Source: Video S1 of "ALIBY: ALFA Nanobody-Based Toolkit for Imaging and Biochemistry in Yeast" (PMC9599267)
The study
The authors build plasmids for labelling proteins in the budding yeast Saccharomyces cerevisiae with a small epitope (the ALFA tag), which is then detected in live cells by a nanobody fused to a green fluorescent protein. They compare this with conventional direct GFP fusions.

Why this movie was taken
It is the conventional-GFP reference for one protein, Bud4, an anillin-like bud site selection protein; this strain carries no ALFA tag. Live cells (S288C-derived strain ESM356) were grown in synthetic complete medium at 30°C and filmed on a laser scanning confocal microscope, 7 z-slices 0.5 µm apart, one time point per minute; the printed clock runs from 0 to 99 min. Three panels show the same field: left, Bud4 fused at its C terminus to GFP (green); middle, the septin Cdc3-mCherry (red), used as a bud neck and cell cycle marker; right, merge. Scale bar 5 µm.

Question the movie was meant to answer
Where is Bud4-GFP in the cell over time, and how do its position and brightness relate to those of the Cdc3 marker?

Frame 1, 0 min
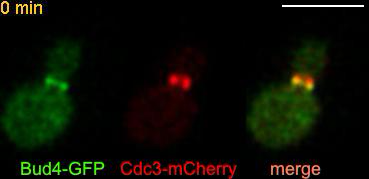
This is a budding yeast cell dividing asymmetrically: the mother pushes growth into a bud, and the two stay joined through a narrow neck. Septins, including Cdc3, assemble there into filaments that form a collar, which serves as a scaffold for other proteins and a diffusion barrier at the membrane. In other work, at cytokinesis this collar splits into two rings flanking the division site. Bud4, an anillin-like protein, binds septins, stabilises the rings through that transition and helps mark where haploid cells will place their next bud, beside the old division site. The movie asks when and where Bud4, directly fused to GFP, joins and leaves the septin structure.

The cell is now mid-cycle, with a bud about half the mother's width and an unsplit collar: Cdc3 makes two bright spots at the neck edges, as expected for a ring or hourglass seen side-on. Bud4 is already there, as a thinner, fainter band with brighter ends. It overlaps Cdc3 but sits slightly toward the mother, most clearly at one edge, which suggests enrichment on the mother side, although a small shift between channels could mimic this. The diffuse Bud4-GFP channel signal in both compartments is probably unbound protein plus autofluorescence.

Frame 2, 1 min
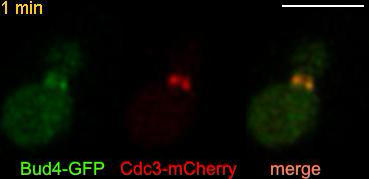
The septin collar remains unsplit and Bud4 stays bound to it, so the neck shows no clear step in the cell cycle over this minute. Cdc3 still marks the two neck edges, and the bud has not measurably grown, which is expected when a bud takes tens of minutes to enlarge.

Bud4 looks fainter and more blurred at the neck, but Cdc3 and the cytoplasm of mother and bud dim by a similar fraction, roughly a third for each protein in the neck region. A loss shared by both markers and both cell bodies points to a focus change or early bleaching, not to Bud4 leaving the collar. Bud4 still sits slightly on the mother's side of Cdc3, though by about 0.08 µm where it was 0.16 µm. An offset that halves in a minute is partly noise, so enrichment on the mother side is neither confirmed nor excluded.

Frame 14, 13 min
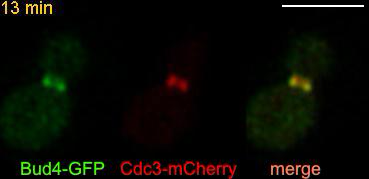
The bud is growing while the septin collar at its base stays whole and keeps its Bud4. Over these 12 minutes the bud widens from about 2.1 to 2.7 µm, the clearest change in the cell, as expected while secretion is still directed into the bud and cytokinesis has not begun.

Bud4 at the neck sharpens into two edge spots by about 5 min and then roughly holds its brightness to 13 min, while the diffuse Bud4-channel signal in the mother falls by about a third and Cdc3 at the neck also dims. Bud4 therefore gains relative to both references. Modest recruitment that offsets bleaching would explain this, but so could better focus at the neck, because Bud4 does not rise in absolute terms. Other work places Bud4 on the septin hourglass after S/G2 (PMC8656427), which fits gradual loading at this stage.

Bud4 lies about 0.1 µm to the mother's side of Cdc3 through 9 min, and the offset halves by 10 to 13 min. A fixed channel shift would not shrink in this way, so a slight early bias of Bud4 toward the mother side is probable, although it is below the resolution limit and cell tilt could contribute.

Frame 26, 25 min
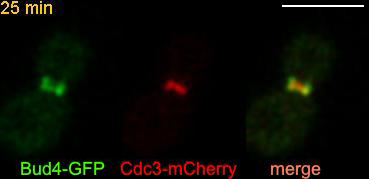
The cell is now loading more Bud4 onto a septin collar that remains whole, so it is still before cytokinesis. From about 15 to 24 min Bud4's edge spots brighten by roughly 40% above the cytoplasm, while the diffuse Bud4 signal drops only slightly and Cdc3 at the same place changes little. A rise confined to one protein on a steady scaffold favours net recruitment over focus. Cdc3's change from two spots to a thin bar at 25 min is within the flicker between time points, so it is not evidence of remodelling. The bud widens only slightly, to about 3 µm.

Bud4 also spreads along the mother–bud axis, from about 0.5 to 0.65 µm. By 23 to 25 min it extends past Cdc3 on the bud side and at the outer margins of the neck, while Cdc3 dominates the middle. The early mother-side offset fades to nearly nothing over the same period, as if Bud4 first lay toward the mother and then filled the bud side as well. Other work places Bud4 at both outer zones of the septin hourglass before splitting, where it and Bud3 guide formation of the two rings (PMC8656427). The pattern here fits that, but it is close to the resolution limit.

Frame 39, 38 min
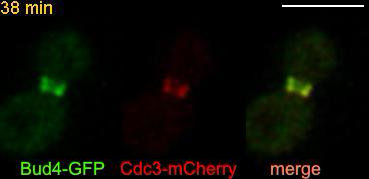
The cell is probably beginning to split its septin collar, the remodelling that opens cytokinesis. Cdc3 at the neck falls by roughly half between 30 and 33 min after holding nearly level for 20 min, and its compact edge spots stretch into short bars along the mother–bud axis by 34 to 38 min. Bleaching is a poor explanation: the loss is abrupt and confined to the neck, and diffuse Cdc3 rises slightly afterwards, as expected if subunits are released into the cytoplasm. In other work, labelled septins dim markedly at the bud neck when the rings split (PMC11433133), because filaments in the middle of the hourglass are lost while those at its ends are kept (PMC8656427).

Bud4 behaves in the opposite way. It brightens modestly through the same minutes and lengthens with the collar, so it is retained as septins leave. That fits its known role of stabilising the ends of the hourglass through this transition.

Two separate rings are not resolved yet: the bars are joined across the neck, and the two proteins overlap almost fully. The bud has nearly stopped growing, which also suits a cell at mitotic exit.

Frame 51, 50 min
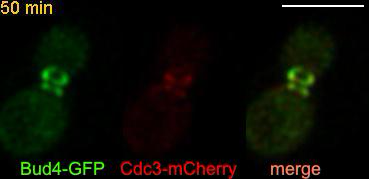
The daughter now hinges away from the mother, a step of cell separation that follows the earlier splitting of the collar. From 44 to 48 min Bud4 resolves into two bands about 0.5 µm apart, and faint Cdc3 shows the same two tiers, so the rings had parted before the cells moved. Between 49 and 50 min the bud-side ring tips open into an oblique loop while its fainter partner stays nearly edge-on. Such a fast turn suggests that the wall joining the cells has given way on one side.

The delay fits this order. The Cdc3 loss that marks splitting came at about 31 to 33 min, some 17 min earlier. In other work the actomyosin ring constricts within 4 to 5 min of splitting (PMC6545438), and wall-digesting enzymes then free the daughter. Neither membrane closure nor the septum is labelled here.

The mother may already be preparing its next bud. From 45 min a weak Cdc3 streak extends from the neck along the mother's shoulder, about twice as bright as her cytoplasm, with no Bud4. In other work new septins appear in mothers within about 16 min of ring splitting (PMC10617600), but the streak is faint and variable. Bud4 and Cdc3 mark both old rings, and diffuse Bud4-channel signal rises as the neck bands dim after 45 min, perhaps because some Bud4 is released.

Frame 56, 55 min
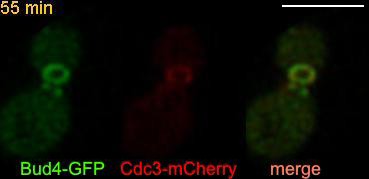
The two cells keep separating, each with its own septin ring, and Bud4 stays on both, though unequally. The daughter-side Bud4 ring changes from a patchy, tilted loop into a more even oval, and Cdc3 shows the same ring by 53 and 55 min. The ring holds its width at about 1.3 µm across its crest, slightly more than the collar's edge spots, as expected of a septin ring that does not constrict. The bud swings sideways relative to the mother and the ring levels with it, so the daughter is probably turning on a remaining attachment.

On the mother side, Bud4 is down to weak spots and Cdc3 is barely detectable by 53 to 55 min. One Bud4 spot lasts longer but flickers, so this ring may be disassembling first. The mother's body stays in focus and bleaching would dim both rings alike, which leaves real loss as the likeliest reason, although a small tilt could add to it. Mothers usually have a shorter G1 than daughters and clear old septins for the next cycle.

The faint Cdc3 streak along the mother's shoulder weakens after about 52 min, so new septin assembly is not yet secure.

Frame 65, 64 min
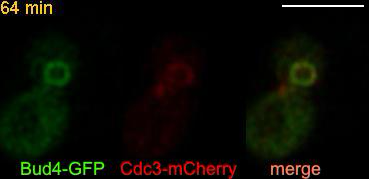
The mother is probably starting its next cycle by assembling septins at a new bud site while its old ring comes apart. The weak Cdc3 streak on the mother's shoulder returns from about 58 min and becomes a compact patch by 61 to 64 min. It lies about 0.5 µm outside the nearer of the old Bud4 spots and has almost no Bud4. That fits axial budding in haploids, in which new septins appear next to the old ring (PMC10617600). A piece of old ring that has lost Bud4 remains possible until a bud emerges there.

The mother-side Bud4 spots fade, flicker at 61 to 62 min and are undetectable by 64 min, strengthening the case that this ring disassembles first. The daughter-side ring keeps both proteins and its width, but rounds from oval to nearly circular, as expected if the daughter pivots further until the ring is seen face-on. The daughter's cytoplasm dims from about 60 min more than the mother's, so its body is probably turning out of the imaged slices. The dimming of its ring may therefore reflect focus as much as loss of protein.

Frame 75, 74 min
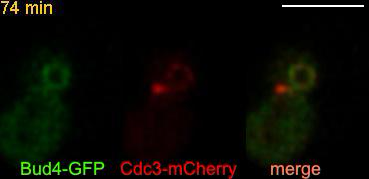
The mother is probably building up septins at its next bud site, the step that precedes bud emergence. The Cdc3 patch beside the old division site shifts between streak and spot with little sustained gain until about 71 min, then strengthens about threefold by 74 min into the brightest Cdc3 structure in the cell. Bleaching can only dim it, and a dissolving ring fragment should fade, so this weakens the leftover-ring alternative I kept open at 64 min. In other work, Cdc42 and its effectors recruit septins into such a cluster, which then opens into a ring. It briefly looks two-lobed at 73 min, but no stable ring or bud is visible yet, and the patch lies so near the junction that its assignment to the mother remains an inference.

Bud4 shows no comparable enrichment there, so septins evidently accumulate first. The daughter's old ring keeps its width and both proteins but dims further. The daughter's cytoplasm almost disappears over the same minutes while the mother's stays steady, so general bleaching does not explain the change; the daughter has probably turned out of the imaged slices, with its ring left face-on near the contact. Slow loss from the ring remains possible.

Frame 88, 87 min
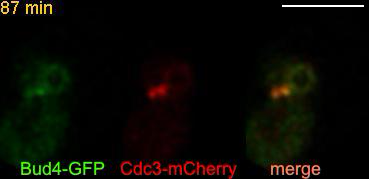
The mother has probably turned its septin cluster into a new ring at the next bud site, and Bud4 is now joining it. The compact Cdc3 patch broadens into a short bar by 76 to 78 min, then resolves into two adjoining spots by 82 to 87 min, as expected of a ring or young collar seen side-on. Bud4 is faint there at 77 to 80 min, becomes clear from about 81 min and forms two spots that coincide with the Cdc3 pair. Cdc3 was already bright without it at 74 min, so bleed-through is unlikely. Bud4 thus follows the strong septin build-up by under 10 min and the first compact patch by about 20 min, and the leftover-ring alternative is now improbable. Other work describes Bud4 on the hourglass after S/G2 (PMC8656427), so its arrival on such a young ring is early.

Diffuse signal beyond the new ring begins to rise in the Bud4 channel from about 84 min, while the region of the departed daughter stays dark. This is probably a bud starting to emerge.

The daughter's old ring keeps its width while both proteins fade further, though both can still be traced at 87 min. Slow disassembly is plausible, perhaps with septin reuse, but focus and bleaching could contribute.

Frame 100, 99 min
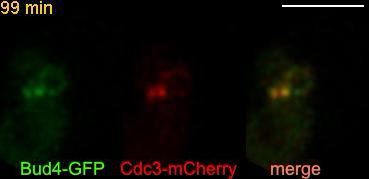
The mother is consolidating its new septin ring, and Bud4 is becoming a regular part of it. Bud4 sharpens into two spots by 89 min and stays on the Cdc3 pair to 99 min, strengthening modestly, though the balance between its two spots fluctuates. Cdc3 has roughly levelled off and the mother's diffuse Bud4-channel signal is steady, so the rising Bud4-to-Cdc3 ratio points to continued recruitment onto an existing scaffold. The pair, about 0.75 µm apart in Bud4 and 0.6 µm in Cdc3, fits a narrow ring seen side-on.

A growing bud is now probable beyond this ring. Diffuse signal in both channels spreads outward from it and keeps rising to 99 min, while the area where the daughter's body had been stays dark. Overlap with the daughter is therefore a poor explanation, although no clear bud outline is visible.

The daughter's old ring keeps roughly its width and both proteins almost 50 min after the daughter swung away, well over an hour after the collar began to split. It is patchier and dimmer by 99 min, consistent with slow disassembly, bleaching or focus.

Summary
In budding yeast, septins scaffold the bud neck and Bud4 binds and stabilises them. From 0 to about 30 min this cell kept one unsplit Cdc3 collar between mother and growing bud. Bud4 was already present at 0 min, at first slightly to the mother's side, and strengthened from about 15 to 24 min. Between 30 and 33 min Cdc3 at the neck fell by roughly half while Bud4 rose and the collar lengthened, probably the start of splitting and cytokinesis. By 44 to 48 min two rings were resolved, and between 49 and 50 min the daughter swung away as the cells separated. Its ring then turned face-on without constricting. The mother-side Bud4 ring was undetectable by 64 min, whereas the daughter's persisted, dimming, to 99 min. Meanwhile Cdc3 appeared on the mother beside the old division site, as a weak streak from about 45 min and a patch from 61 min. It was strong by 74 min and formed a pair of spots by 82 to 87 min, probably a new ring. Bud4 joined clearly from about 81 min. A new bud probably began to emerge from about 84 min.

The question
The movie answers this clearly for position and partly for brightness. Bud4 lies with Cdc3 at the neck before division (0 and 25 min) and on the split rings (50 min). It remains with Cdc3 on the daughter's old ring at 74 min but is absent from the new Cdc3 patch, then coincides with the new Cdc3 pair at 99 min. Bud4 therefore follows organised septin structures rather than every septin assembly. Their brightness is not proportional: Bud4 rises as Cdc3 drops at splitting, and at the new site it lags the first compact Cdc3 patch by about 20 min and the strong build-up by under 10 min. Bleaching, focus and tilt prevent exact comparison, and this is one cell.

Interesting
First, the mother's old ring loses Bud4 much sooner than the daughter's. Septin turnover may be tied to each cell's own G1, with the mother entering its next cycle earlier. The difference is clear and general bleaching would not favour one ring, but its cause is open. Many cells could be scored with a G1/S reporter, with or without a G1 delay.

Second, new septins assemble as the mother's old Bud4 mark fades, and Bud4 returns only later. The axial landmark may be needed only briefly, before Bud4 takes up a separate septin-binding role. I am moderately confident of the order. Depleting Bud4 rapidly before or after patch formation would test it.

Third, Cdc3 leaves the neck abruptly while Bud4 keeps accumulating. Other work reports marked septin loss at splitting (PMC11433133), from the middle of the hourglass, with Bud4 at the retained ends (PMC8656427). Bleaching fits poorly, because diffuse Cdc3 does not fall. Bud4 loading beforehand may set how much septin each ring keeps; varying Bud4 dose and measuring both rings in many cells would test that.

